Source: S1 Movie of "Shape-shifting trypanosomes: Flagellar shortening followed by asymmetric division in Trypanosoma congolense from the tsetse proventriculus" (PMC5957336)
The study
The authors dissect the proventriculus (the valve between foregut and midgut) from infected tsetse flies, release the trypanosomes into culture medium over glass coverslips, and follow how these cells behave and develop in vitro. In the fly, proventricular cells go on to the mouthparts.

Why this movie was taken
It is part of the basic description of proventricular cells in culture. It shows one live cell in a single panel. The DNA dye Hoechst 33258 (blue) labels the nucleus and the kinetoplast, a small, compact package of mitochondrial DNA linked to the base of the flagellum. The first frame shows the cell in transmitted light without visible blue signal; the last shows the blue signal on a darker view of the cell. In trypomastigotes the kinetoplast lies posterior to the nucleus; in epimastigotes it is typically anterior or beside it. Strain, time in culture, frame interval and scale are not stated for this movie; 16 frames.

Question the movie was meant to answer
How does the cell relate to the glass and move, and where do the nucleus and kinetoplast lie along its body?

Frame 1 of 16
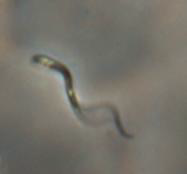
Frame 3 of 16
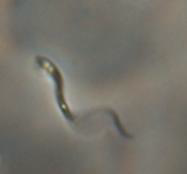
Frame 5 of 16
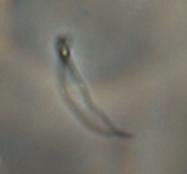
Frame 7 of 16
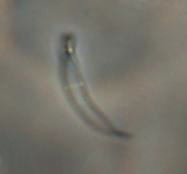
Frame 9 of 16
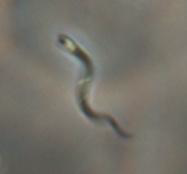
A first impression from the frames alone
Vigorous beating continues while a very short terminal stretch stays held. Seen: the tapered tip keeps its place relative to the field through S-bends, arcs and sharp turns, while the blunt end sweeps sideways. The stretch immediately behind the tip turns from steep (frames 1-3, 9-10) to shallow (frames 4-8, 11), but the last few percent of the cell turns much less. Established: T. congolense can anchor by its flagellum, and a free trypanosome would normally be pulled forward tip first. Inference: this is a small, tip-restricted adhesion in a cell that has not stopped beating, perhaps an early attachment stage before a longer contact forms. The beat would then load the flagellum tip repeatedly, and that pull or the contact itself could be a cue for later remodelling. The contact is not resolved, and no remodelling is seen here.

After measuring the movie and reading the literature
Trypanosome tethered by its front tip keeps beating
In this one cell, the front tip (no more than about a tenth of the body) stays pinned to one spot while the rest whips about, which the source paper already describes as the first step of attachment to glass.

What is missing comes first. The contact with the glass is not imaged, the cell is not followed, no flow was applied, and there is no free cell in this movie for comparison. So the adhesion is inferred, and the idea that pull or contact cues remodelling is untested.

The observation holds, in one of one cell. The tapered end stays put in all sixteen frames, varying by about 0.3 px SD over the eleven transmitted-light frames, while the blunt end ranges over 38 px in each axis. Background drift is at most about 1.5 px, though the smooth background makes that a loose test. Turning begins close to the held end: 11 degrees of spread over the first 5 px, 58 over the next 5, 80 over the next. Always-dark pixels reach 14 px, about 10% of a 150 px cell. Orientation at the extreme tip is noisy, so a swivel is possible. The kinetoplast lies near the free blunt end, so the held tip is anterior.

This is already in the source paper, which cites this movie for anterior attachment, names the flagellum's anterior tip as the first contact, and describes the later shift to mid-flagellum. What remains is a held-length estimate for one cell.

Does tip contact precede a longer one? The evidence is mixed. S3's lower cell, from T=2 h, hinges about a quarter of its length behind the tip in about 9 of 12 sampled frames by eye, and its always-dark stretch was 19-48 px in 10 of 10 windows. But S2's upper cell fell to 13-14 px in 3 of 10 windows, neither of the two cells lengthened steadily, and that measure need not include the tip. I put this step at about 45% for the present cell.

One further measurement goes against an 'early' reading. The kinetoplast lies at 0.03-0.04 of body length from the posterior, like the 2 h mean of 0.036 and unlike 0.127 at time zero. The cell may already have begun remodelling, or may have re-attached by its tip. Individual scatter is too wide to date it.

In Leishmania and Crithidia, adhesion precedes flagellar shortening. That makes contact a reasonable trigger, without singling out pull.

Deciding test: reflection imaging of single cells from first contact, with contact length and kinetoplast position recorded together. If contact always lengthens before the kinetoplast shifts, or if older cells often re-attach by the tip, the novel reading fails.

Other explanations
1. Tip stuck to debris or a surface irregularity: no particle seen at the tip, but contact is unresolved. About 6%.
2. Apparent stillness from a stabilised crop or drift: against, background drift at most about 1.5 px and tip fixed in 16 of 16 frames; the smooth background limits this test. About 3%.
3. Posterior end held: against, kinetoplast at the free blunt end in the 3 frames measured. Below 1%.
Separate question, how long the contact is: a contact over 15 px throughout is unlikely (about 5%), since the axis turns by 80 deg at 10-15 px.
Separate question, what stage: beginning of a permanent attachment, one of the transient contacts the authors describe, or re-attachment by the tip of an older cell. The movie cannot choose; the last two together are about as likely as the first (about 55% against 45%).

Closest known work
Nearest: PMC5957336 (the source, opened): same movie, same claim of tip-first attachment then shift to mid-flagellum. Left as new: only a held-length estimate for one cell, and its kinetoplast position read against the S2 Table.
PMC10195081 (Leishmania, passages opened): cells fixed at a point move about it, the attachment region slides along the flagellum, early stages reversible, shortening follows; differs in species and first contact anywhere along the flagellum.
PMC11520290 (Crithidia, passages opened): attachment followed by flagellar shortening and plaque; cAMP drop proposed between initial and stable adhesion; differs in species.
PMC10919850 (T. congolense TcREG9.1, passages opened): raises forcible detachment by beat vigour in bloodstream-type cells; differs in stage.
PMC3384477 (T. congolense in tsetse, passages opened): attachment described as prerequisite for metacyclic differentiation; differs in stage.
Others were seen only as search abstracts.

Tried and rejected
Whole-image phase correlation for drift: unstable, replaced by a background-only fit. Route-based cell lengths of 161-168 px and the first staging script (137 px in frame 14, then crashed) were wrong and replaced by a check. Skeleton lengths of held stretches are inflated by branches; a check used instead. Gradient orientation at the tip cannot separate clamp from swivel. Steady lengthening of the held stretch within S2 or S3: not found. A correction to my first draft: file s014 is S5 Movie and s015 is S6 Movie; S4 was decoded but not viewed.

